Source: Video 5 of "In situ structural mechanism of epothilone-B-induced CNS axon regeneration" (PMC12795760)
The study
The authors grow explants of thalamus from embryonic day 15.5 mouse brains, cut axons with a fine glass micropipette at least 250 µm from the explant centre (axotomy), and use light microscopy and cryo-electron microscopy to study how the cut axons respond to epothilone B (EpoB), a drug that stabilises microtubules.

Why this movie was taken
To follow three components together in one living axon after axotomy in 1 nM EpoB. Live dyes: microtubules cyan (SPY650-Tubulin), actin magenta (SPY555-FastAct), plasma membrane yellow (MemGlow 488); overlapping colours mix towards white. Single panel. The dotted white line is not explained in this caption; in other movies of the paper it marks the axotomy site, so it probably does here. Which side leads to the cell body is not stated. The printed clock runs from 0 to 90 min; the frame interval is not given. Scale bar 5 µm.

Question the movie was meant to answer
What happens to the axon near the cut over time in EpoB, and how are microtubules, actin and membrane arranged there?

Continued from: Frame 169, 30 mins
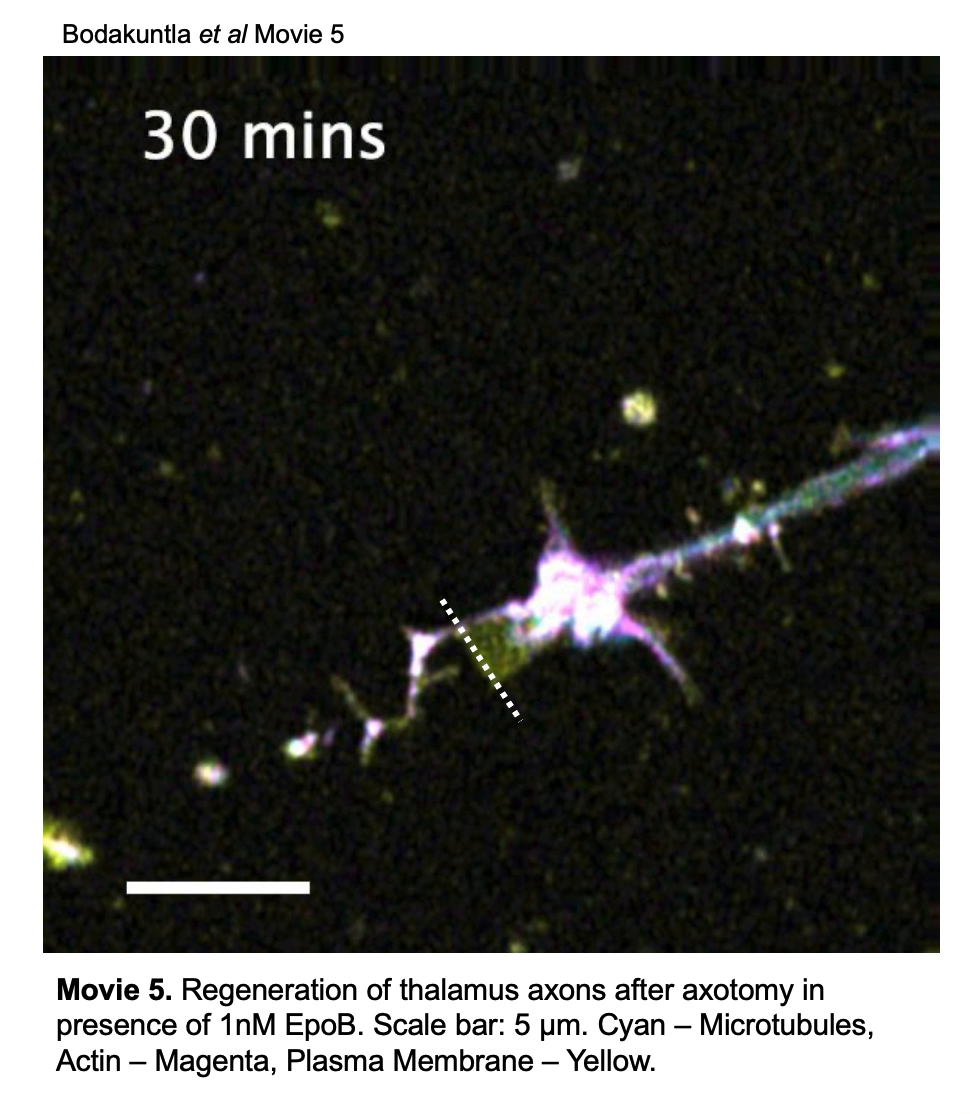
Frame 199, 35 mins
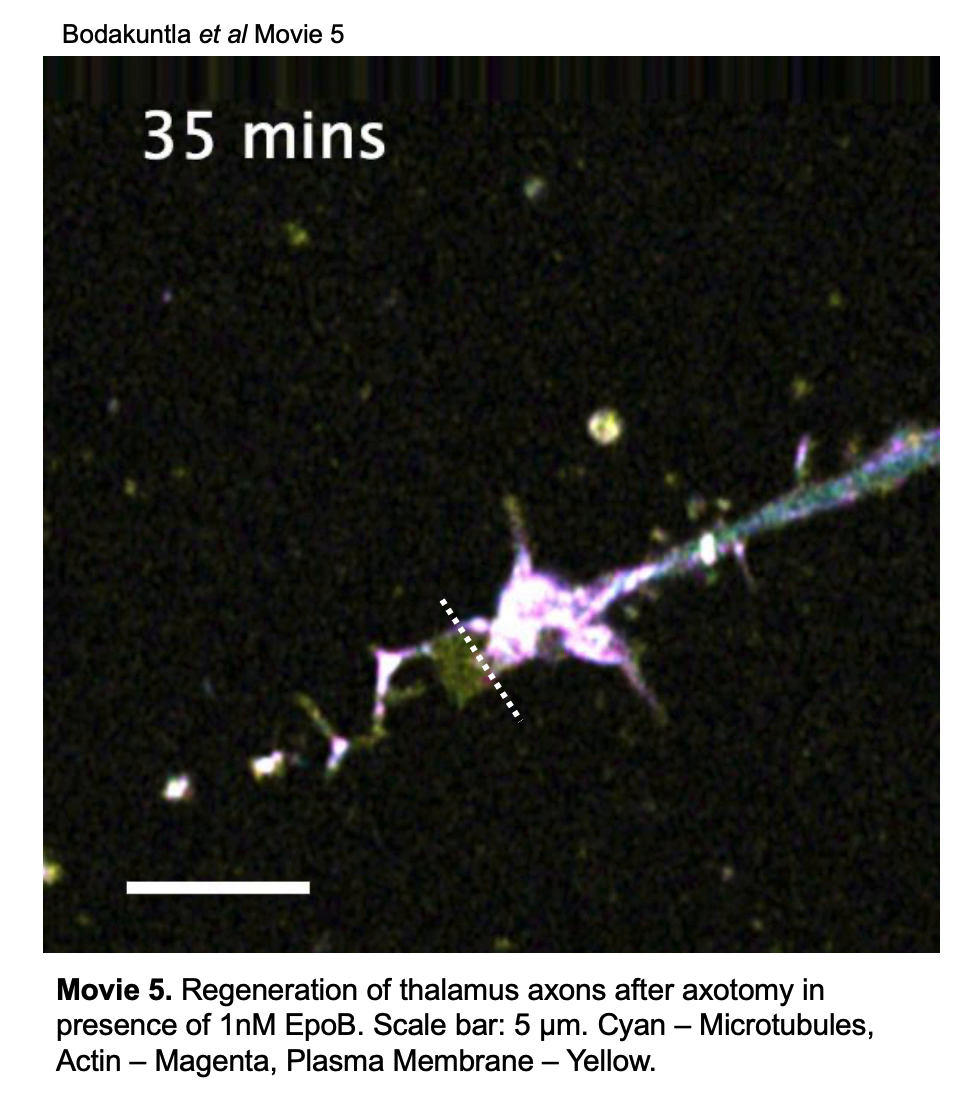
The stump keeps its membrane-rich patch while rearranging the cytoskeleton behind it. The patch seems to cross the probable cut line, but debris and the distal strand have all moved by the same roughly 1 µm, so this is field drift, not growth. Against the substrate its outer edge is almost unchanged. Persistence to a third time point further favours a thin, attached veil over a single short-lived bleb. The tubulin-rich edging at its base is less evident and a faint actin signal appears there, so microtubules have not visibly followed the membrane forward.

Behind it, the compact body opens: a dense lobe spreads along the rear protrusion, leaving a notch between it and the main body, while both side tips stay anchored. Contraction relaxing, or material being pulled toward that anchored protrusion, could do this. The neck narrows into a brighter, actin-rich strand.

Along the shaft, a thin actin-rich process, probably a filopodium, rises where only faint membrane signal lay before, while the tubulin-rich core stays continuous.

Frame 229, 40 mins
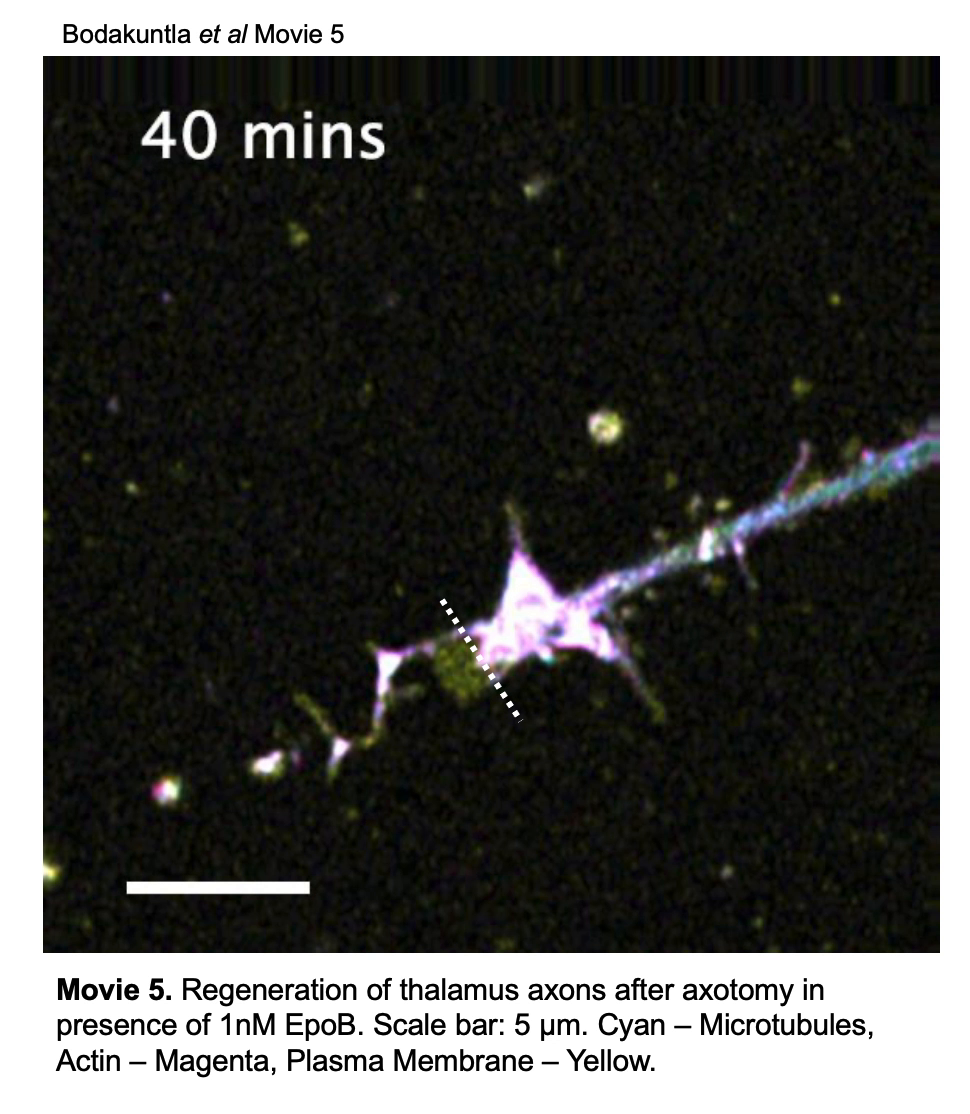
The stump shifts cytoskeleton and cytoplasm back toward its leading side, so its dense contents now press against the base of the membrane-rich patch. The debris is steady over this interval, so this small forward shift, under about 0.5 µm, is real movement, though no larger than earlier reversals. The patch persists at a fourth time point but becomes slightly smaller and rounder. The dense material may have entered its base, or the veil's edge may have pulled in; neither shows microtubules extending through it.

The front protrusion regains its broad triangular base while the notch beside the rear protrusion partly closes, and both tips stay anchored. This third filling of the front base supports repeated redistribution of cytoplasm and actin between fixed adhesions, probably through alternating contraction and relaxation.

The neck loses some of its bright actin signal but keeps its tubulin signal. Along the shaft, the filopodium-like process now joins the axon through a tilted, actin-containing base, consistent with local actin assembly.

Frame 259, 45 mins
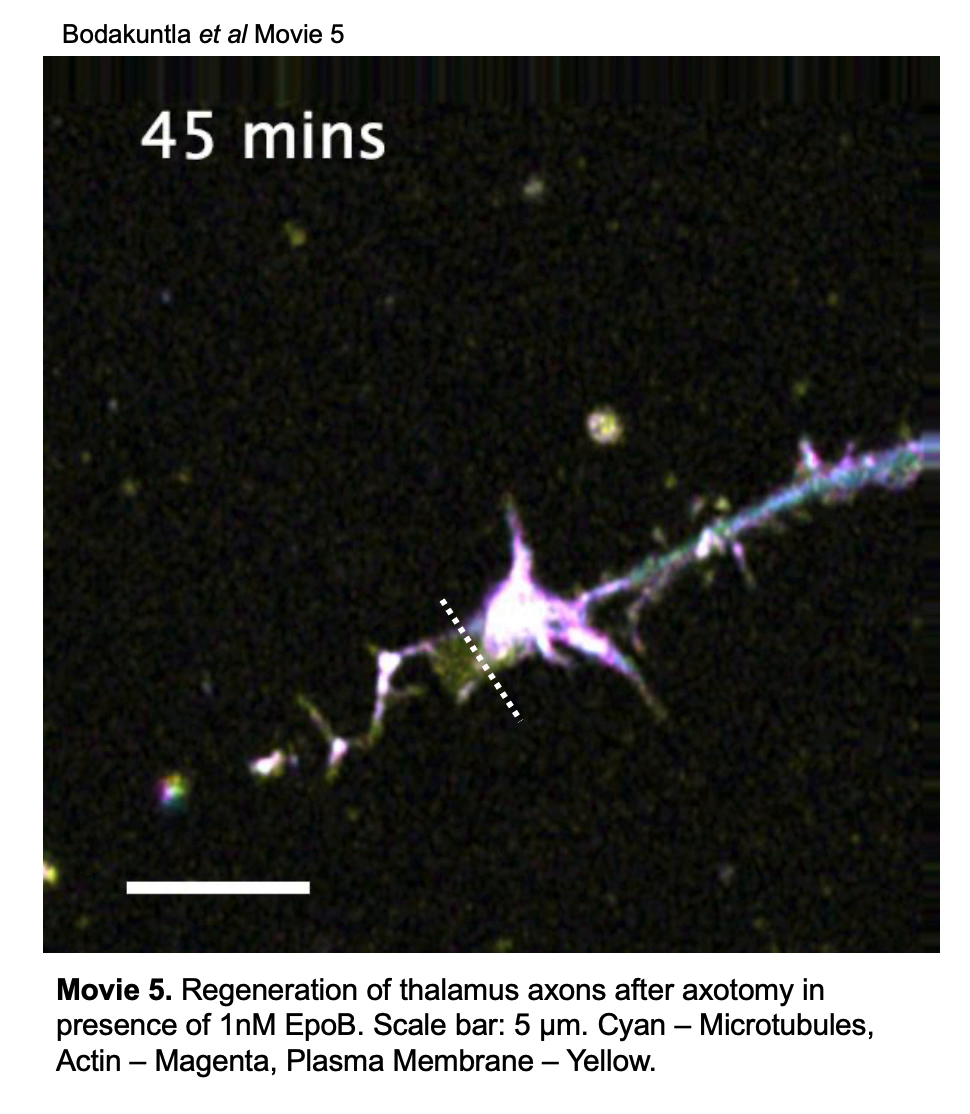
The stump contracts into its roundest, densest body yet, and its contents withdraw up to about 0.5 µm from the probable cut line. The debris holds still, so this is real and undoes the last forward shift. The membrane-rich patch does not retreat with them; it becomes dimmer and ragged, and membrane signal now shows where the body withdrew. That favours an adherent veil over a bleb. Within the veil a short rod, about 0.7 µm long, now carries actin and tubulin signal along the outer margin, where a thin process stood before the veil formed. So cytoskeleton has begun to reach the veil, though only at its edge.

The front protrusion's base collapses to a stalk again, while the rear one fills with actin and some tubulin signal much nearer its anchored tip. Contraction may be squeezing cytoplasm into it, or microtubules may be entering.

The neck thins as a fine, bent process about 2 µm long appears beside it, either a new filopodium or membrane and cortex left attached as the neck narrowed. Farther back, the filopodium-like process shortens into a bright, actin-rich stub and the shaft bows slightly, yet tubulin signal stays continuous along it.

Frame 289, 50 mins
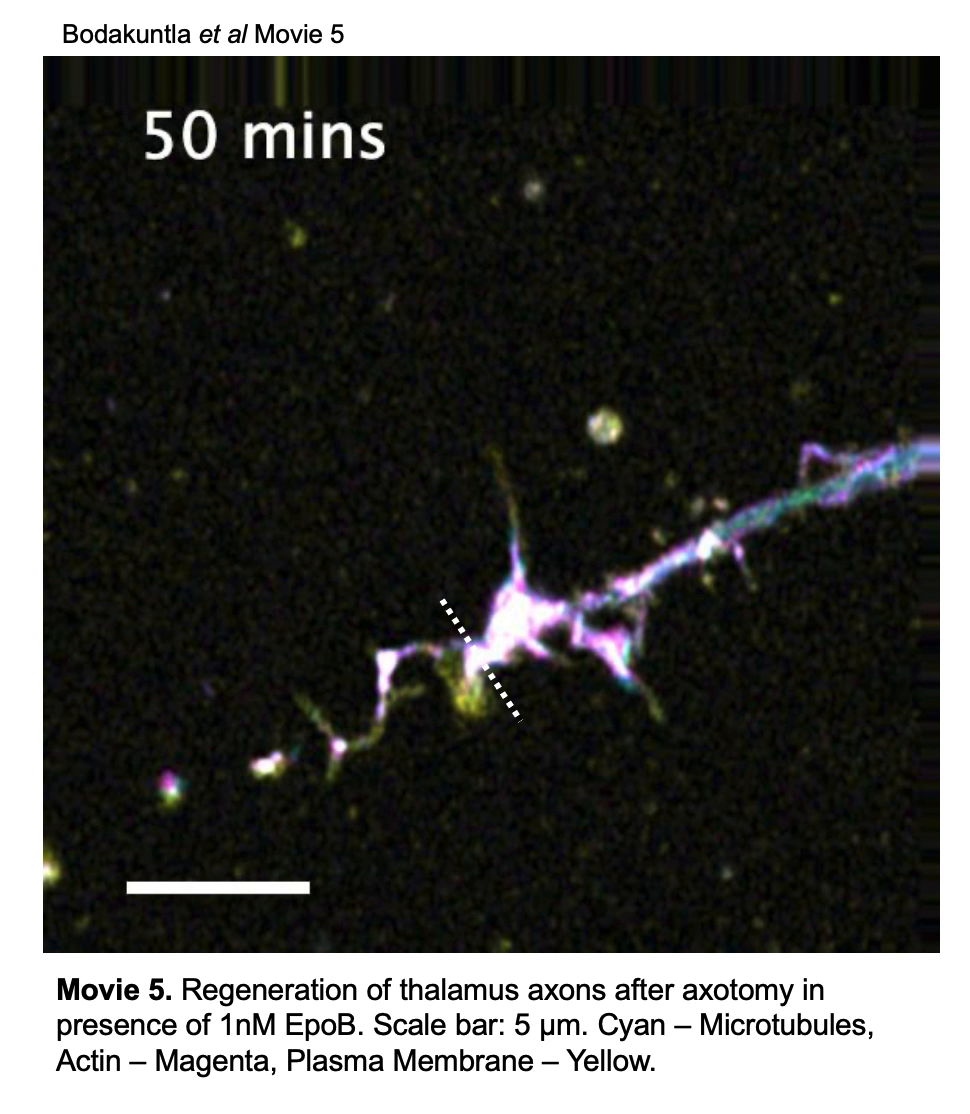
The stump sends dense cytoplasm past the probable cut line for the first time: a narrow lobe, about 0.5-1 µm long, pushes into the base of the veil. The debris is steady, so the movement is real. Actin, tubulin and membrane signals overlap there, so microtubules may have entered, but none is resolved and earlier forward shifts reversed. The veil has gathered into a smaller, brighter membrane-rich cap, perhaps folding or retracting as cytoplasm entered.

The body has thinned, probably by redistribution. The rear protrusion's actin-rich contents pull away into a triangular lobe, linked to the neck by thin processes, with tubulin signal along one edge. Its tip remains anchored, so tension could have drawn it out.

The front protrusion lengthens by more than 1 µm as a fine, mainly membrane-labelled process, so its tip is not permanently fixed, as I had suggested. The neck gains actin signal, and the stub on the shaft becomes a hooked, actin-rich process beside a continuous tubulin core.

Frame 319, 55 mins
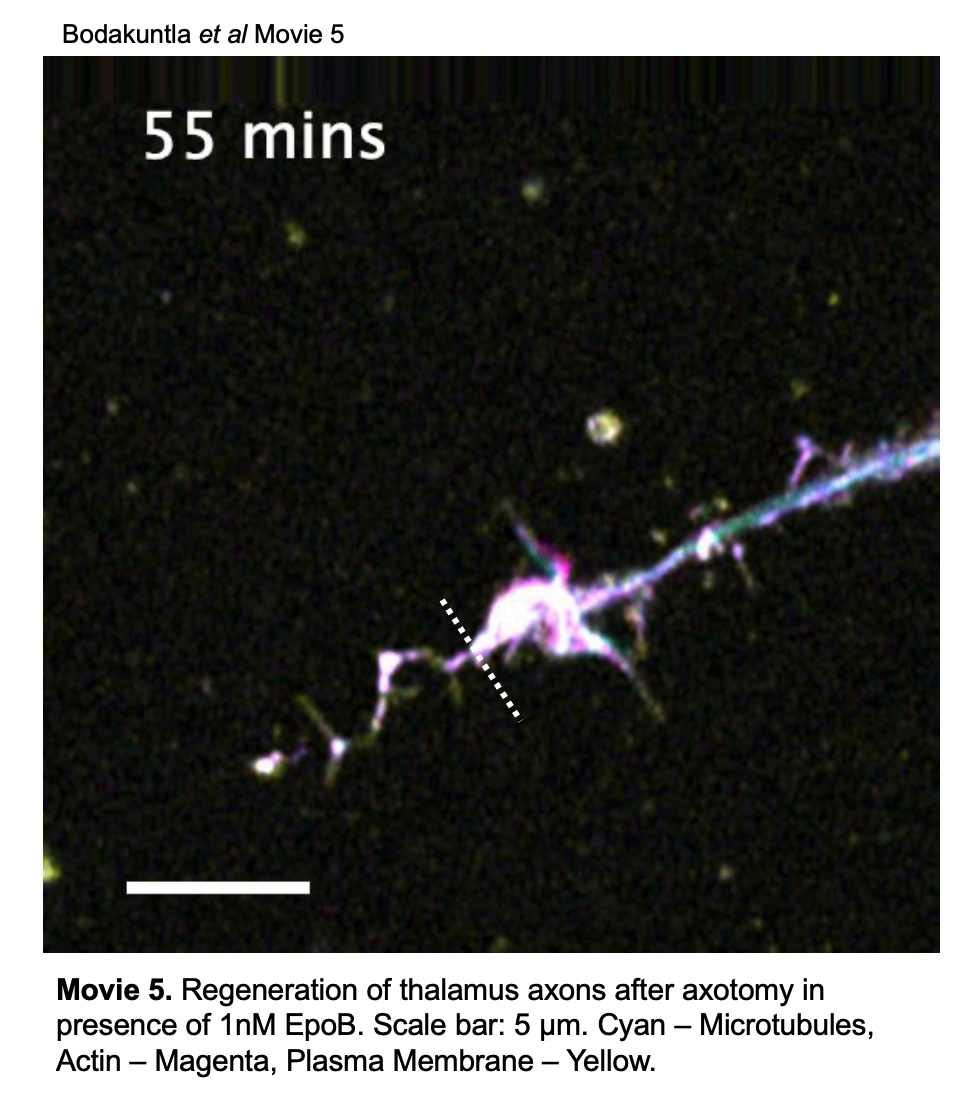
The stump has reversed its advance: the dense lobe beyond the probable cut line withdraws and the veil nearly disappears, leaving a thin, actin-containing strand to the first distal bead. The nearby debris and the bead hold still, so this is real retraction on a tether, and any microtubule entry was not maintained. The veil, which I had favoured as adherent, was therefore only temporarily held. The farthest detached fragment beyond the strand is gone, probably washed free or lifted out of focus, so that fragment at least was only loosely held.

Cytoplasm gathers into a rounded body about 3 µm across as the rear lobe rejoins it, leaving a fine process detached from that lobe. A dense, arched band runs through the body toward the still-anchored rear tip. Microtubules may be bending there, but the overlapping signals are too saturated to tell.

The front protrusion shortens by over 1 µm and its base shifts toward the shaft, with actin concentrated on the shaft-facing side and tubulin signal beside it. Contraction could drive both this and the body's gathering. The neck and shaft straighten around continuous tubulin signal, suggesting that the microtubule core persists while the end remodels.

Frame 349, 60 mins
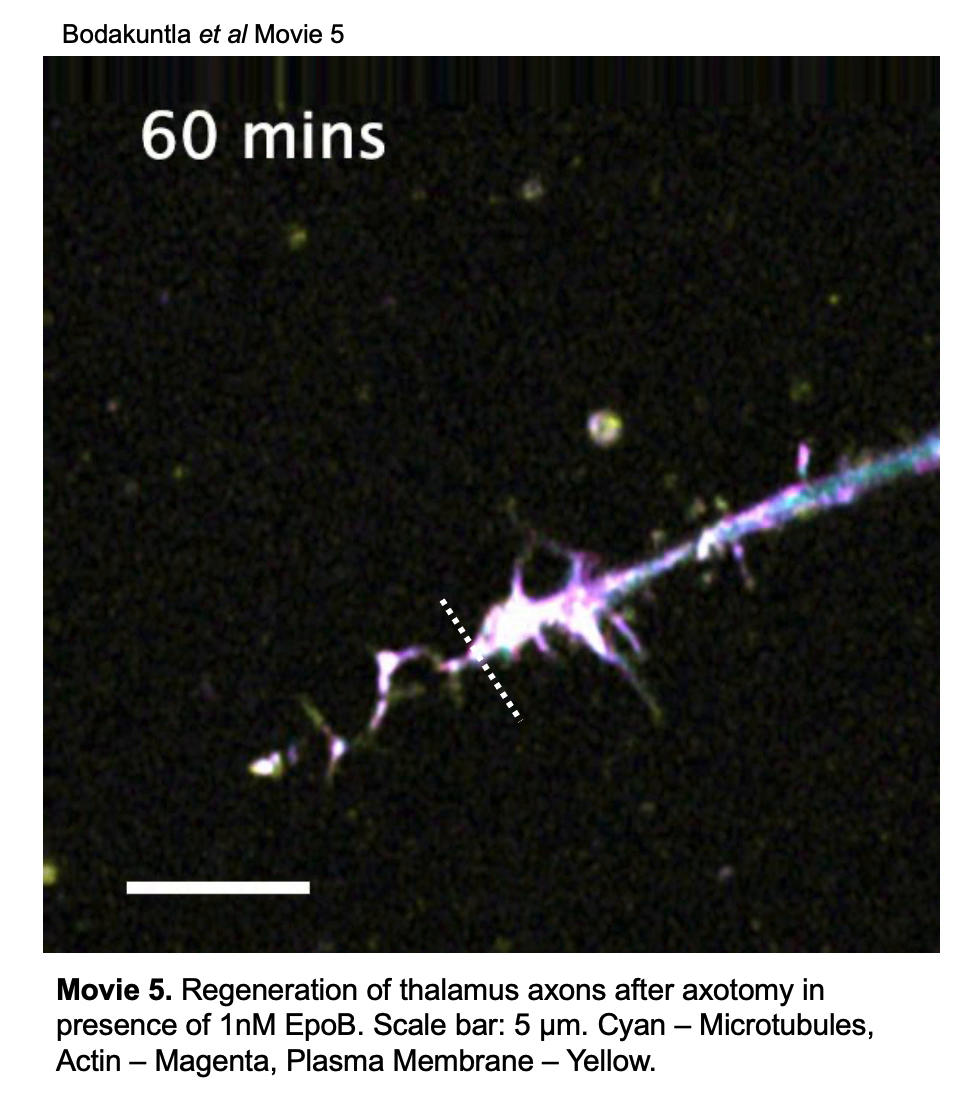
The stump flattens and spreads sideways, turning its rounded body into an elongated, angular one with several processes, so the last contraction was again temporary. The front protrusion is replaced by two short, actin-rich processes about 1.5 µm apart, joined by a faint strand. Its base may have split as cytoplasm drained between fixed attachments, or a second filopodium may have formed.

On the rear side, dense material fills a broader triangular base toward the still-anchored tip. Shorter actin-rich processes flank it, one where the detached fine process lay, suggesting that process rejoined the stump or was replaced. The arched band is gone, so it was not a lasting microtubule loop, though saturation still hides individual microtubules.

The body does not clearly cross the probable cut line, and the distal strand barely changes. The shaft, by contrast, thickens about 7-10 µm behind the cut: actin signal rises by about three quarters and tubulin and membrane by about half, while nearby debris keeps its brightness. A packet of cytoplasm and actin is probably there, perhaps like the actin waves that run to the tips of hippocampal neurites (PMC5741660), but one time point cannot show its direction. The hooked process shortens to an actin-rich rod.

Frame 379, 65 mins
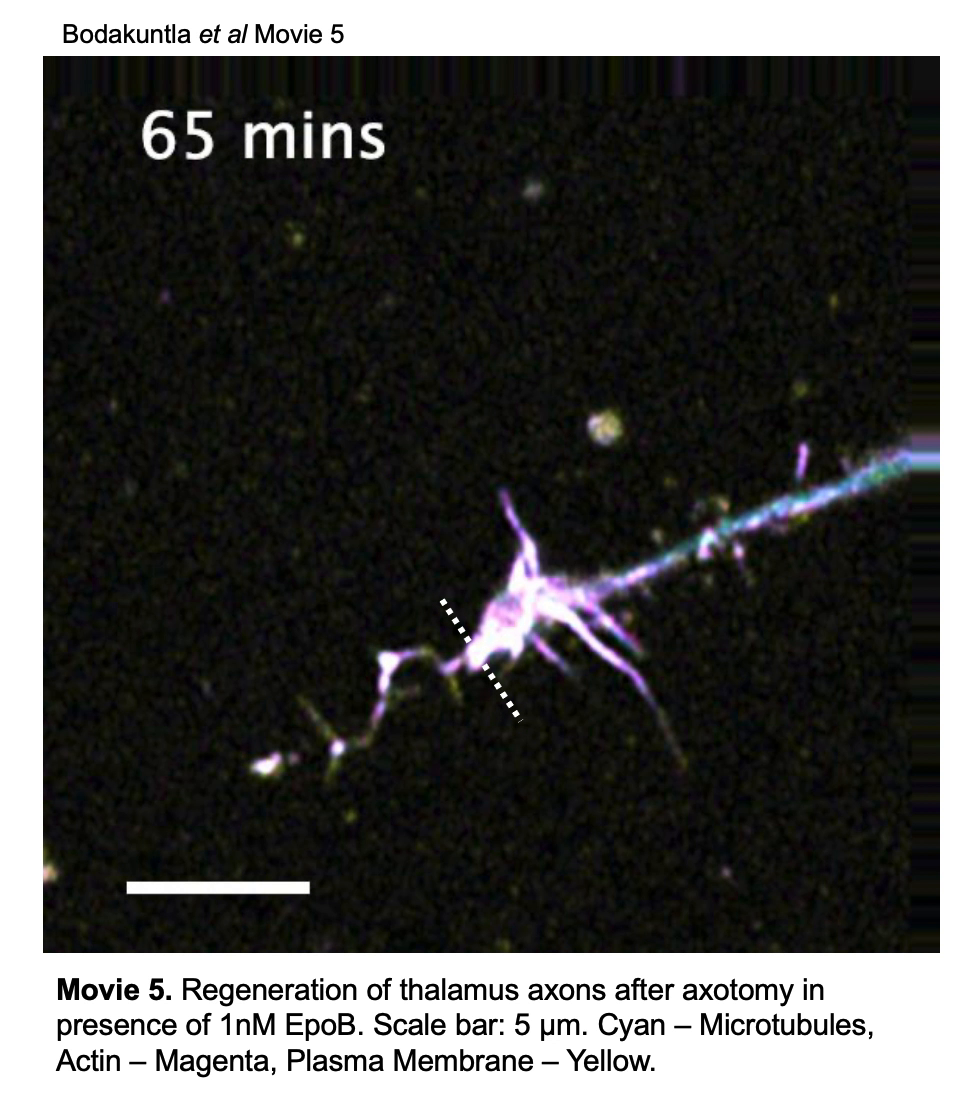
The stump has shifted from spreading its body to extending long filopodium-like processes, giving its most growth-cone-like shape so far. The front pair is replaced by one actin-rich process about 2.5 µm long. The rear process extends its tip by about 1.6 µm while its triangular base narrows into an actin-rich stalk. Debris holds still, so this is real extension and corrects my view of the rear tip as lastingly anchored. Actin polymerisation probably drives it. The outer 2 µm of the rear process carries all three signals only faintly, as a very thin protrusion would.

Tubulin signal runs along the front process almost to its tip and along the rear stalk, at roughly two thirds of the actin signal. Microtubules may therefore accompany the actin bundles early, but actin dye leaking into the tubulin channel could look the same. On the body, actin-rich bands now surround a dimmer interior, so material has probably spread or the body has thinned. It remains near the probable cut line, so sideways exploration has increased without net axon advance.

The shaft loses most of its brief thickening, so that swelling was a passing event, and tubulin signal stays continuous behind the active end. The shaft's horizontal far end is image-edge padding, not a bend.

